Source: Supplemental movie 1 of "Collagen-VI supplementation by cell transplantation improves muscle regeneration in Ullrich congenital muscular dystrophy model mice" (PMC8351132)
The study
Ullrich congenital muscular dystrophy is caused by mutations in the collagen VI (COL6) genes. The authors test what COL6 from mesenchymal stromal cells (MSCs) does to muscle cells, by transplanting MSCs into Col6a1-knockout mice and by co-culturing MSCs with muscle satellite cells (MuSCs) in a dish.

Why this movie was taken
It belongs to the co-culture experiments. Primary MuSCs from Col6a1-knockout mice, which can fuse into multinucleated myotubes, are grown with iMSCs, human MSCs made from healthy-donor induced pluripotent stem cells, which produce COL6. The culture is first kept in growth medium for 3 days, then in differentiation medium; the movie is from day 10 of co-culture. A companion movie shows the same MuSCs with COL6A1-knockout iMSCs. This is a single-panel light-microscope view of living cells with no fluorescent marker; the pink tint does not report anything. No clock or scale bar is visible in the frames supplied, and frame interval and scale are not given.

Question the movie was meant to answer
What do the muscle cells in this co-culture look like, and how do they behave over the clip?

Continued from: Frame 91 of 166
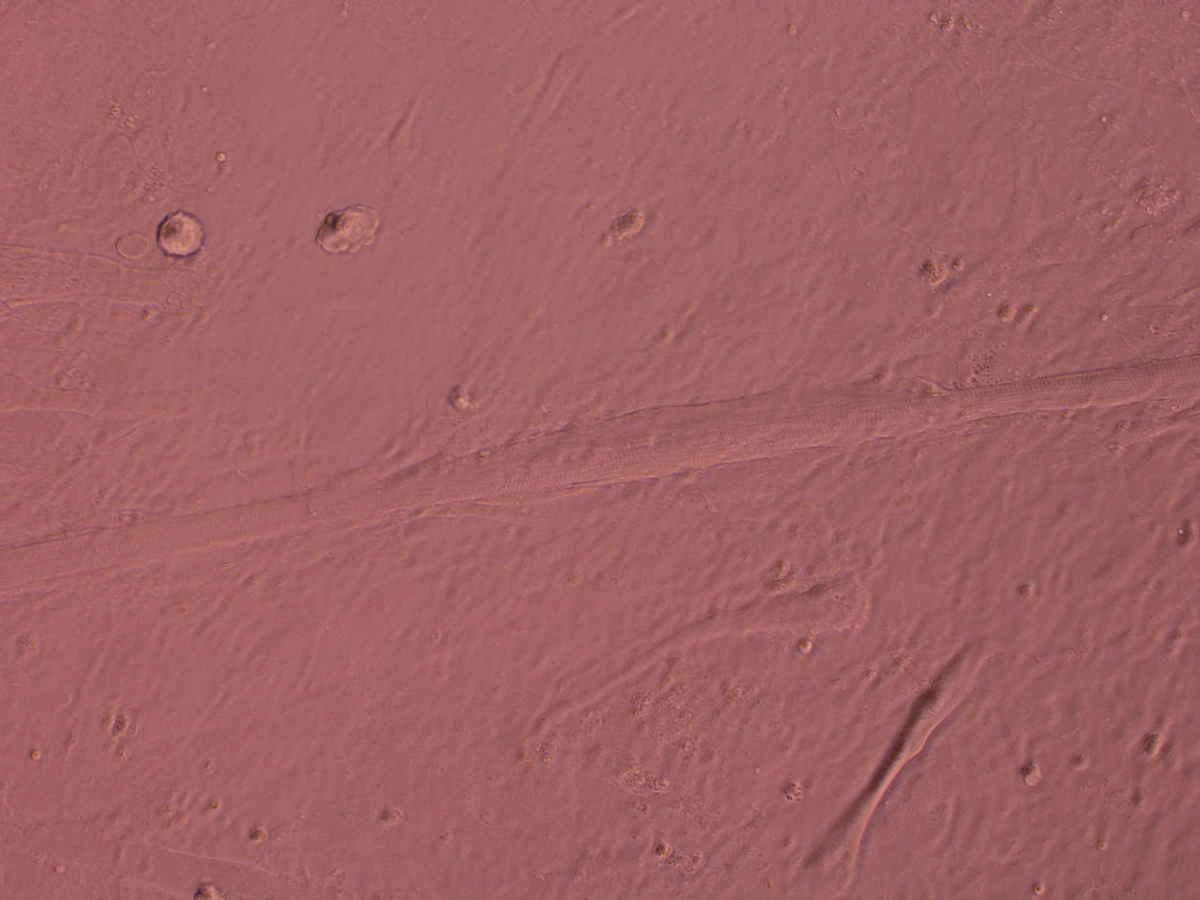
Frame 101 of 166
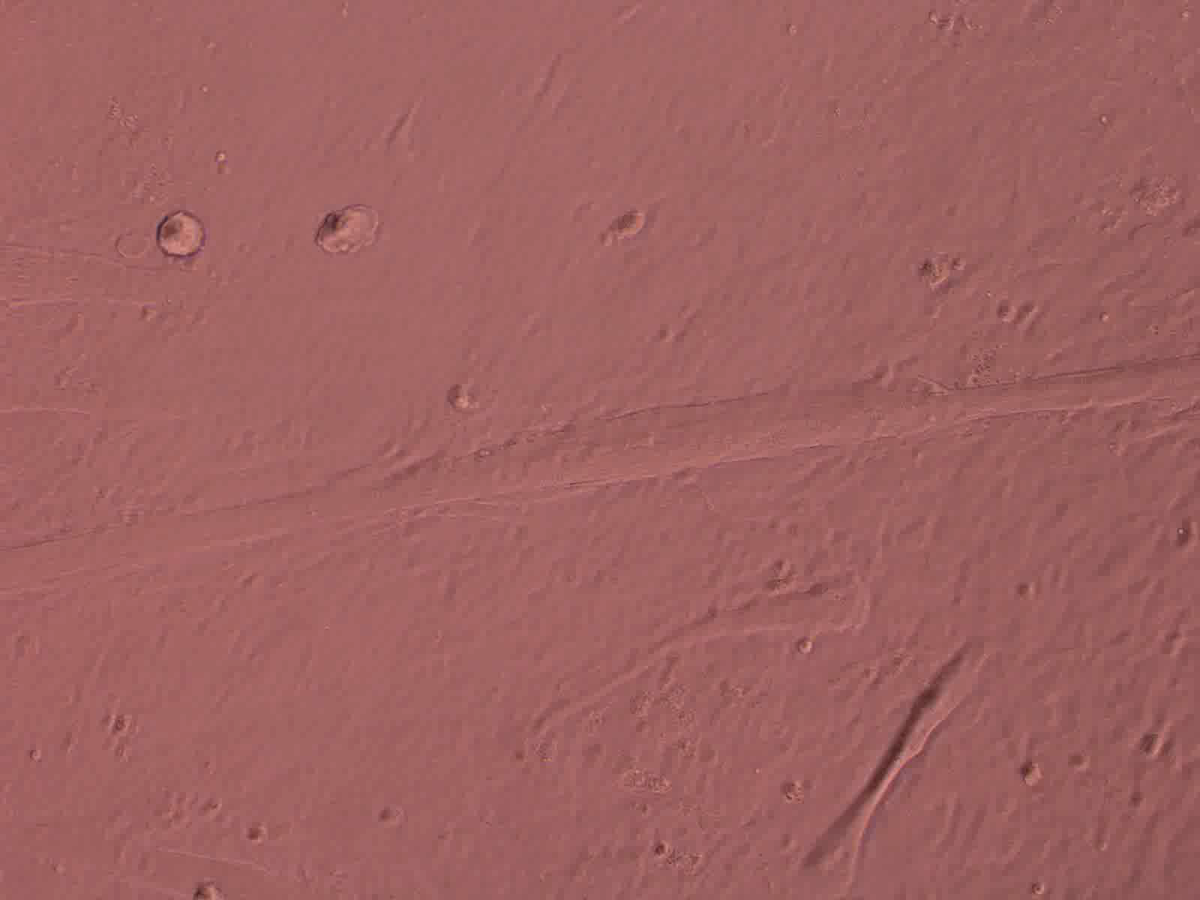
The myotube is in its busiest spell so far. It contracts again at once and stays shortened over frames 92–95, with the thick stretch about 2% shorter and visibly wider, eases almost fully at frame 96, contracts again at frames 97–99, and by frame 101 is lengthened past rest. The first of these lasts about twice as long as a single twitch, so two activations have probably run together before relaxation was complete, as summed twitches do in muscle generally.

The middle of the fibre also shifts toward the junction side over this spell, and the segment beyond the junction-like mark creeps toward the mark. Repeated activity thus builds slow tension on top of the fast twitches.

The cross-bands are lost only at the end, when blocky compression also flattens the surrounding layer, so this is not sarcomere breakdown. The broad-ended flat cell loses its rim and nearby granules in the same way; its outline has not moved. The bulge at one end of the blebbed cell is now distinct, so that cell is not static. The spindle-shaped cell is unchanged.

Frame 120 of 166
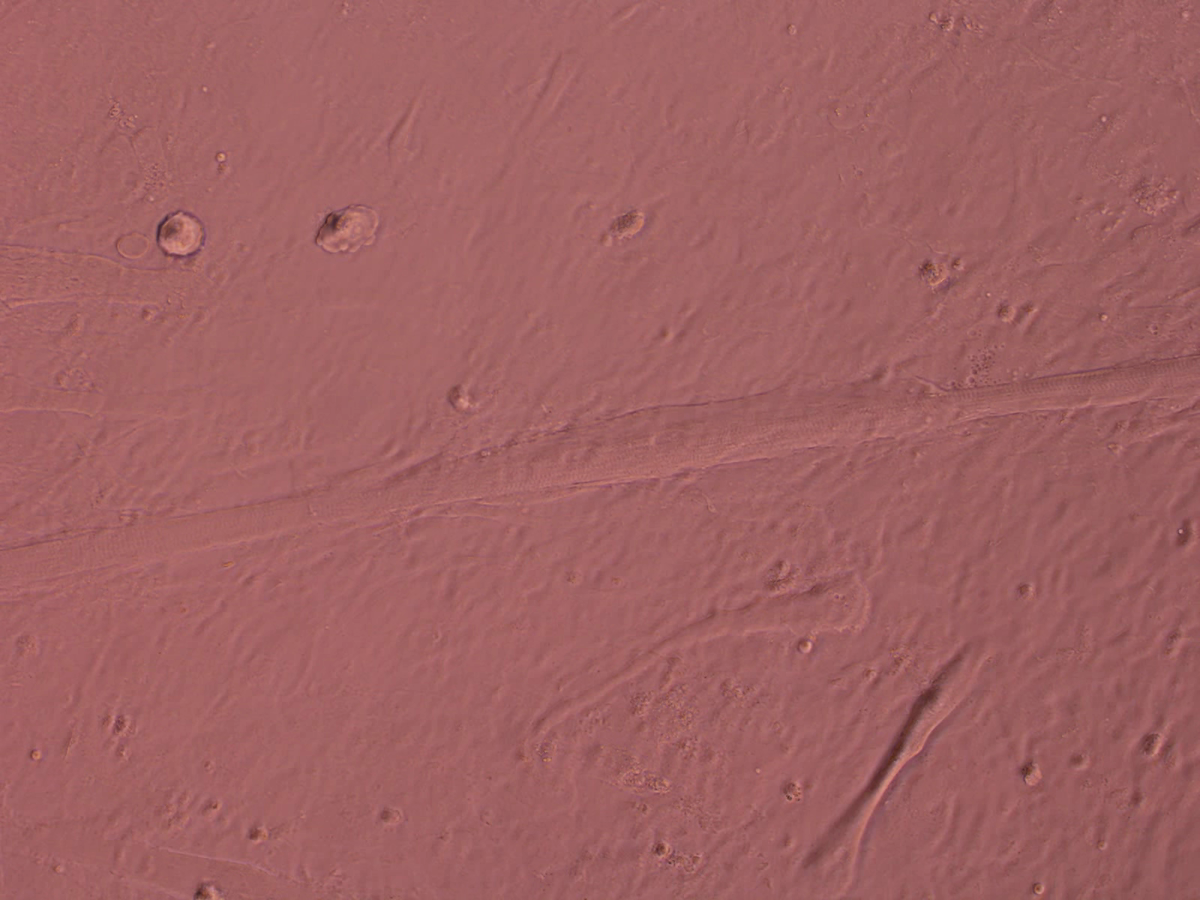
The myotube gives one weaker contraction at about frame 104, pauses, and then contracts strongly again at frames 119–120. The weaker one follows the busiest spell closely and shortens the thick stretch by roughly half as much, although image detail is poor there. The rest after it lasts about ten frames, and the next contraction is back to full size, about 2%. A partly inactivated membrane or a calcium store still refilling would explain that recovery, but neither is reported here.

Fine cross-bands return along the thick stretch and into both thinner ends, in the same step that restores texture across the surrounding layer, so their loss came from compression and not from sarcomere breakdown.

The process near the two rounded cells is again outlined as a broad, lined band, which fits a second myotube but does not prove it; it does not twitch with the main fibre. The blebbed cell's end bulge has grown further and a second low bulge is rising on its side. The spindle-shaped and broad-ended cells are still, so neither fusion nor migration is evident.

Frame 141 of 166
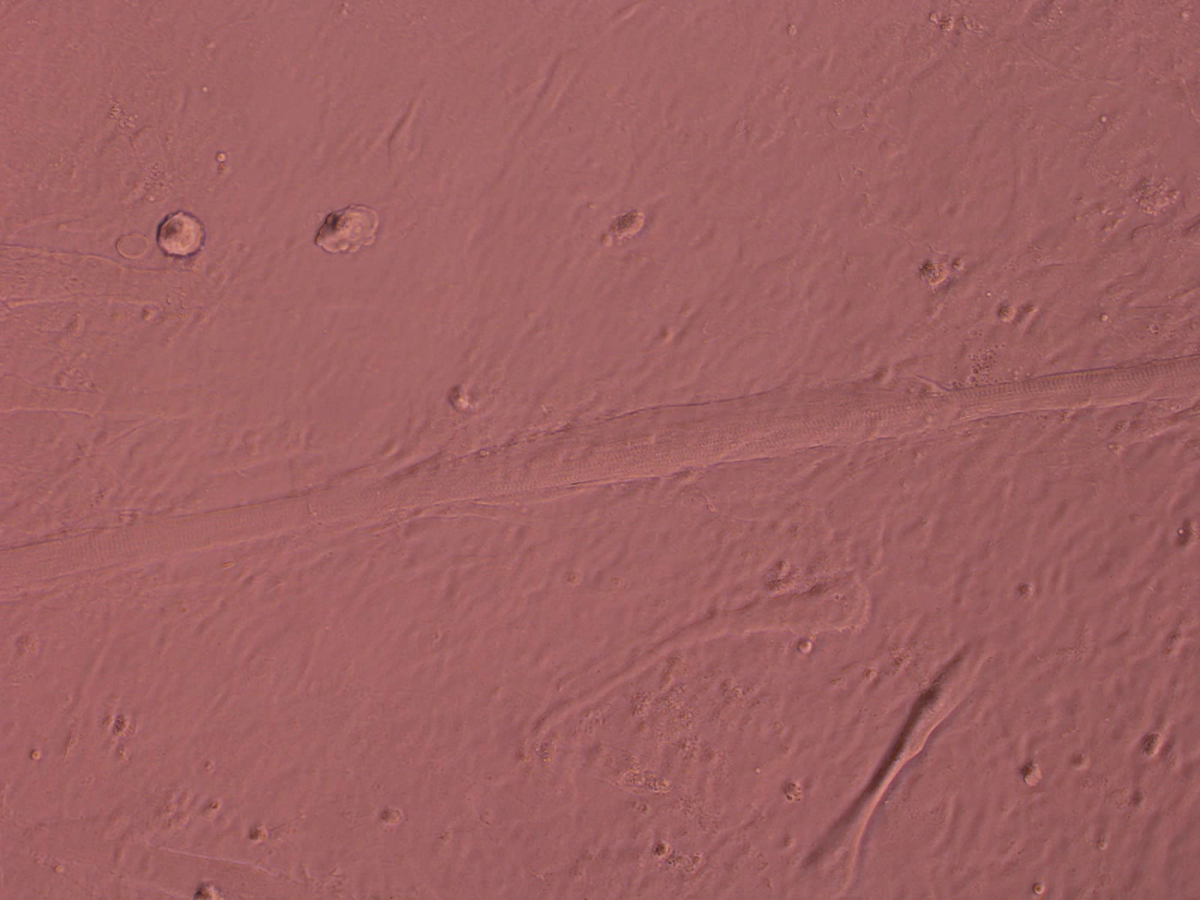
The myotube contracts twice more, at frames 125–126 and 131–133, and then settles to rest by frame 141. Between and after these the thick stretch lengthens past rest, around frames 129 and 135, by up to about 1%, with the flanks shortened. The middle-first, flanks-after order has now repeated through most of the clip, so it looks like a fixed property of this fibre. Uneven sarcomere numbers, calcium release or attachment along its length could each produce it.

The cross-bands are especially clear along the thick stretch and the far thinner end when the fibre comes to rest. Such side-to-side register means that neighbouring myofibrils are aligned; in other muscle, desmin and costameres hold them in line and tie them to the membrane. The order survives repeated contraction, so the fibre is structurally mature and its force-producing machinery works.

The blebbed cell's bulges continue to grow slowly, out of step with the twitches. The possible second myotube, the spindle-shaped and the broad-ended cells do not contract.

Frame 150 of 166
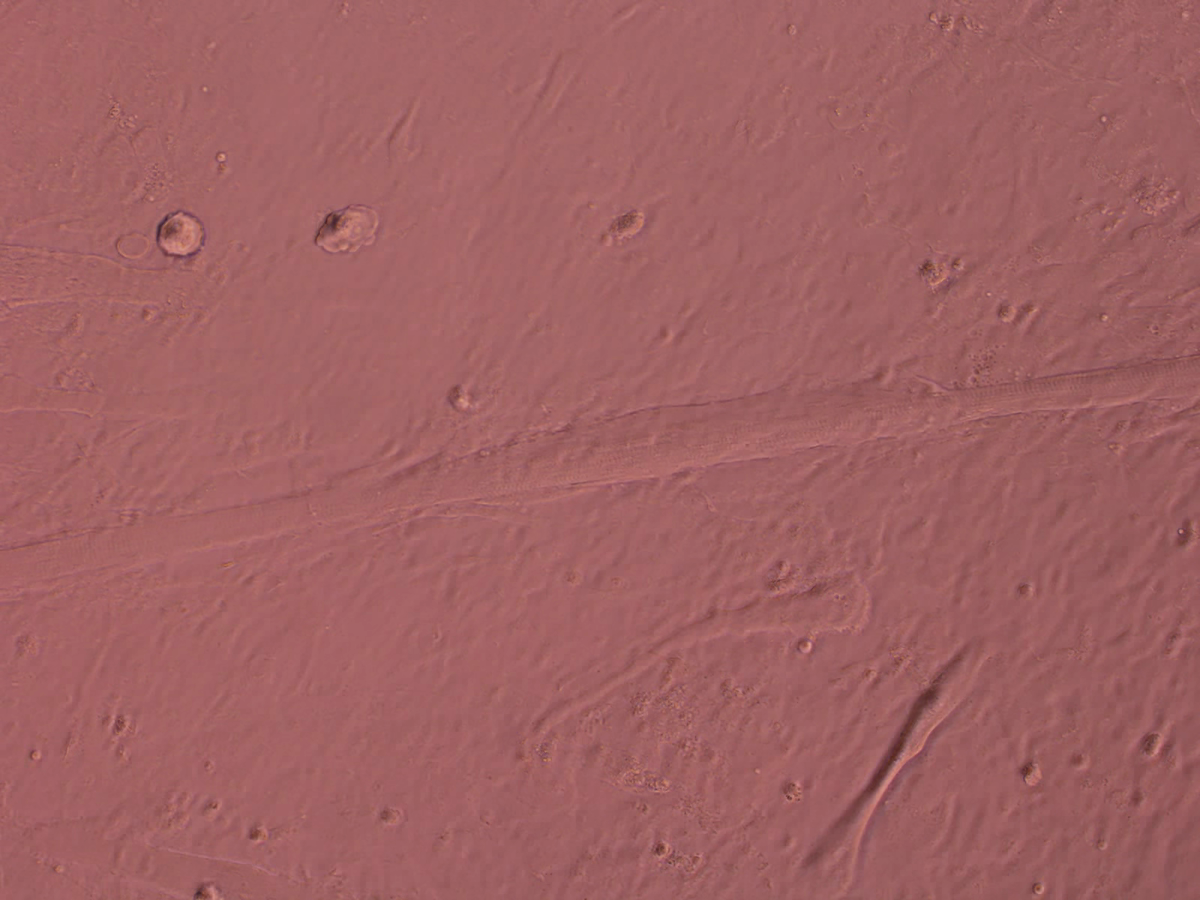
The myotube rests until about frame 146 and then contracts once, at frames 147–149, before returning to resting length at frame 150. The thick stretch shortens by about 2% and the granular patch on the upper border is pulled toward it and released. After a quiet stretch of several frames, this contraction matches the strongest earlier ones, so the fibre shows no lasting fatigue.

A single contraction spans three or four frames. Twitches of cultured muscle usually last from about a tenth of a second to a few tenths, so if this one is typical, the frames are probably tens of milliseconds to about a tenth of a second apart; the file gives no interval, so this is only a guess. The uneven gaps between contractions argue against fixed-rate electrical pacing and fit spontaneous firing.

The cross-bands soften by the end along with texture in the surrounding layer, so image detail is lost, not sarcomeres. The possible second myotube and the spindle-shaped cell do not move in step.

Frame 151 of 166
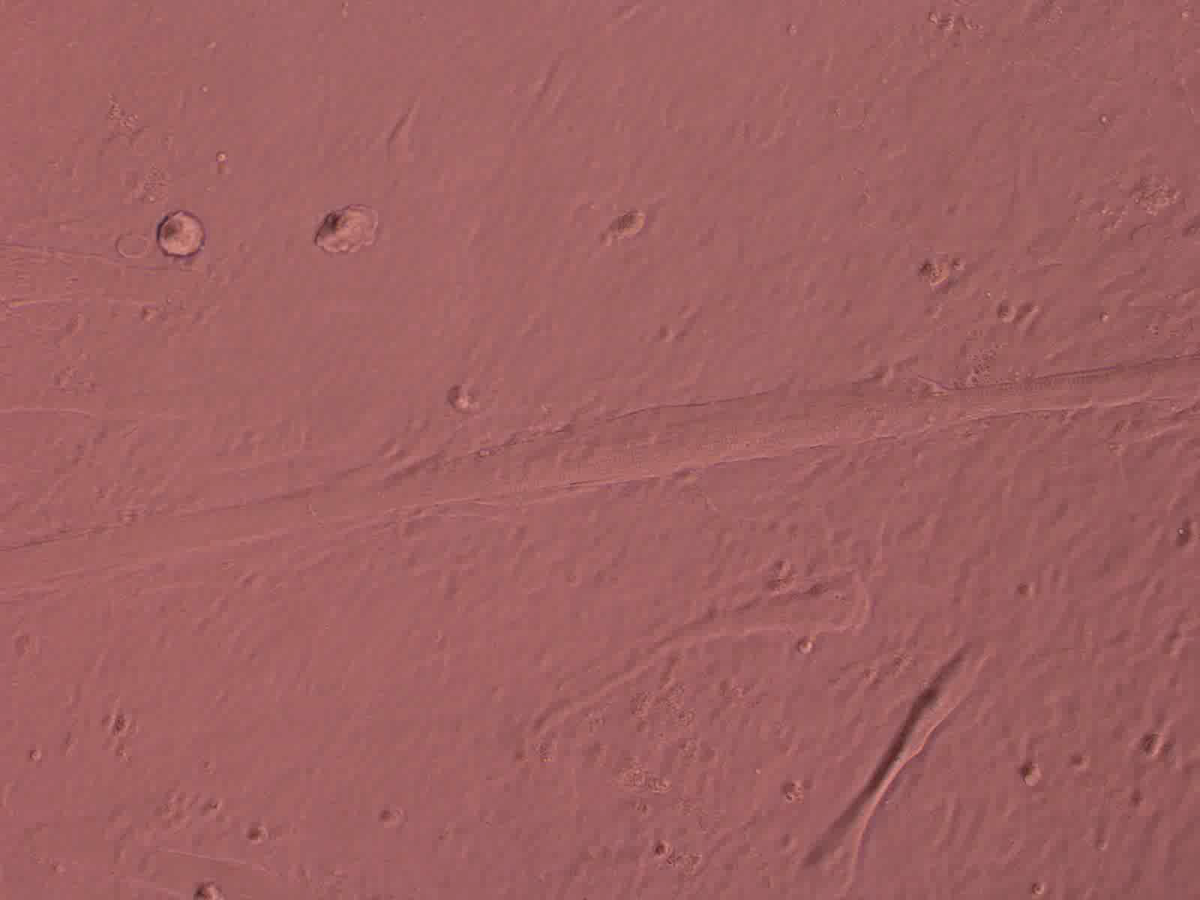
The myotube's middle lengthens slightly past rest across this single-frame step, the same after-stretch that followed earlier contractions as the flanks pull outward.

The cross-bands on the thinner stretch disappear, and the rounded end of the possible second myotube loses its outline, but texture in the surrounding layer turns blocky in the same step. This is compression, not sarcomere breakdown or a retracting cell end, and coarse streaks now within that second process cannot be taken as striations. Its identity therefore stays open.

The blebbed cell keeps the bulges that grew earlier; no further growth can be judged through the lost detail. The spindle-shaped cell is unchanged.

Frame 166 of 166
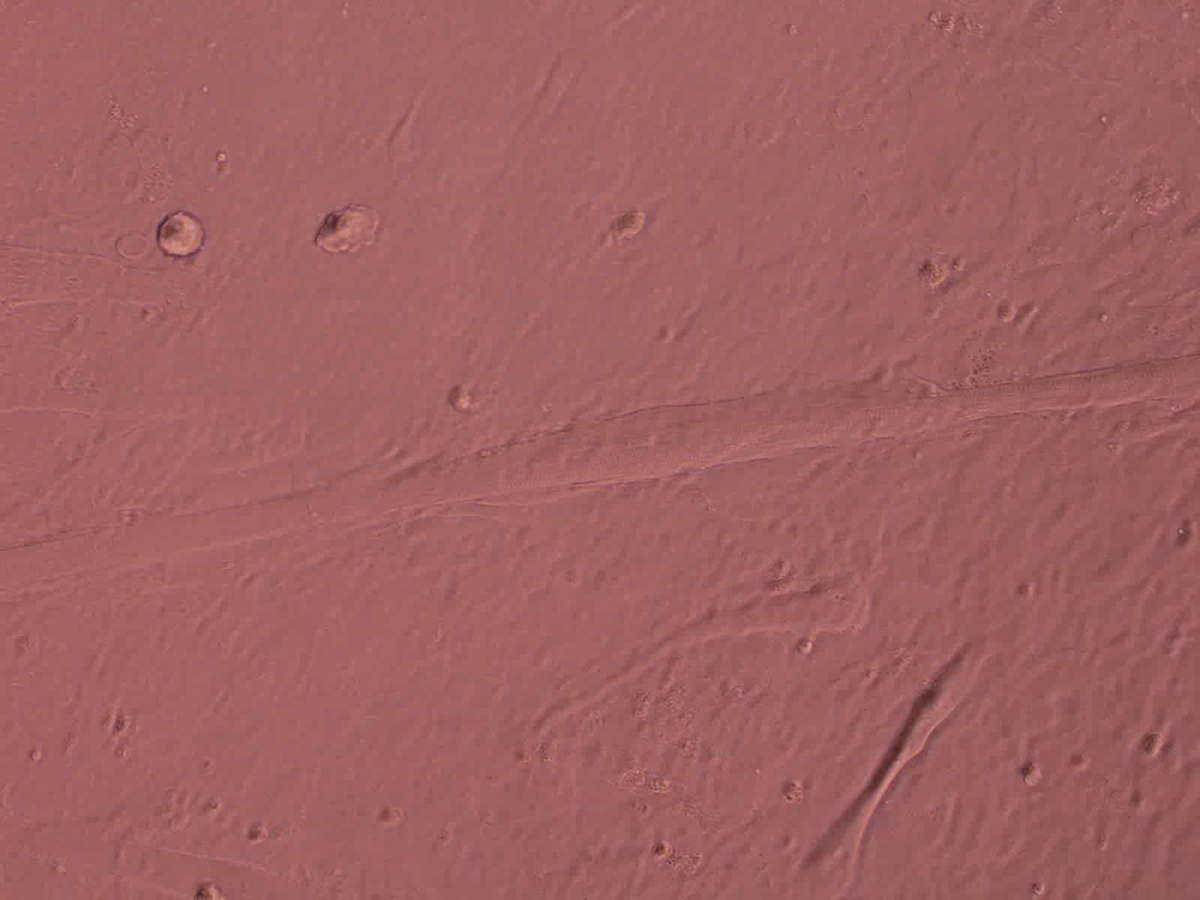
The myotube eases back to rest and then contracts once more, so the clip ends with the fibre shortened and just starting to let go. The contraction begins at about frame 164 and peaks at 165, with the thick stretch about 1.5% shorter and the granular patch pulled toward it. In frames 155–159 the picture is almost frozen by compression, so a brief twitch there could be missed.

The blebbed cell keeps the bulges that grew slowly through the clip, which fits a stressed or dying cell. The spindle-shaped and broad-ended cells and the possible second myotube never joined the contractions, so firing is confined to this fibre and does not spread through the layer.

Overall, Col6a1-knockout satellite cells have made a long, striated myotube in this co-culture that contracts repeatedly, in irregular bursts. Both ends lie outside the field and the fibre is held by its layer, so small shortening does not mean small force. Whether collagen VI from the iMSCs promoted this maturation needs the knockout-iMSC companion, with many fibres measured.

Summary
Col6a1-knockout satellite cells cannot make normal collagen VI, but the healthy iMSCs beside them can supply it. By day 10, the muscle cells have formed a long, broad myotube, probably by fusion, although its nuclei are not resolved. Regular cross-bands, visible from frame 1 and especially clear at frames 48, 120 and 141, show sarcomeres aligned across neighbouring myofibrils. The fibre lies on or in a flat, wrinkled layer, probably iMSCs and their matrix.

The fibre contracts again and again: about 18 shortenings in 166 frames, each about two to four frames long, in irregular bursts (strong examples at frames 19, 27, 60, 89, 92–95, 119, 148). Its thick stretch shortens by about 2% and widens slightly, pulls nearby granules with it, and then lengthens to nearly 1% past rest while the flanks shorten. Pauses fall around frames 48–58, 112–117 and 141–146. In muscle generally, an action potential releases calcium from the sarcoplasmic reticulum, freeing actin for myosin; the repeated contraction and release suggest that this cycle works here, although neither voltage nor calcium is reported. Fading of the bands around frames 31, 71, 101 and 151 is compression, not sarcomere loss. A blebbed cell slowly grows new bulges; the other cells do not visibly migrate or fuse. Frame interval is unknown, so contraction rate and speed cannot be given.

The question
The movie answers this for one fibre: the muscle cells have made a long, striated myotube that contracts repeatedly without fixed rhythm. A possible second myotube and a slender spindle-shaped cell lack markers and do not contract in step. In the knockout-iMSC companion, the field shows short, thin, separate cells with no evident continuous layer, and no repeated contraction could be found above about half to one tracking unit in the noisiest cells, a limit finer than this fibre's shortening across its thick stretch. That contrast fits a benefit from iMSC collagen VI but does not prove it: each movie is one field, cell density and position in the well differ, and very small twitches could be missed. Feeder layers of other stromal cells also help myotubes become contractile (PMC8776910), so collagen VI must be separated from general stromal support by measuring many fibres.

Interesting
1. The thick middle shortens first, then the flanks shorten while the middle is stretched past rest (frames 19–22, 65–68, 133–135). Uneven activation along the fibre, uneven attachment or elastic recoil could explain it. The order is well supported, the cause is not. In other myotubes, weak regions lengthen while neighbouring sarcomeres shorten (PMC4726327). Calcium imaging along the fibre with sarcomere-length tracking would separate the causes.

2. A junction-like mark crosses the thinner stretch, with cross-bands on both sides (frames 86–90), yet the twitch movement fades out near it, and the segment beyond creeps only slowly toward it during bursts. It could be a boundary between two muscle cells, a firm attachment or a fold. Confidence in any one is low. Membrane and nuclear stains, or dye injected on one side, would test whether the cytoplasm is continuous.

3. The contractions come in irregular bursts without any visible trigger, which argues against fixed-rate pacing and suggests spontaneous firing. This is a moderate-confidence reading. Blocking sodium channels or ryanodine receptors, with voltage imaging, would show whether membrane action potentials or internal calcium release set the timing.

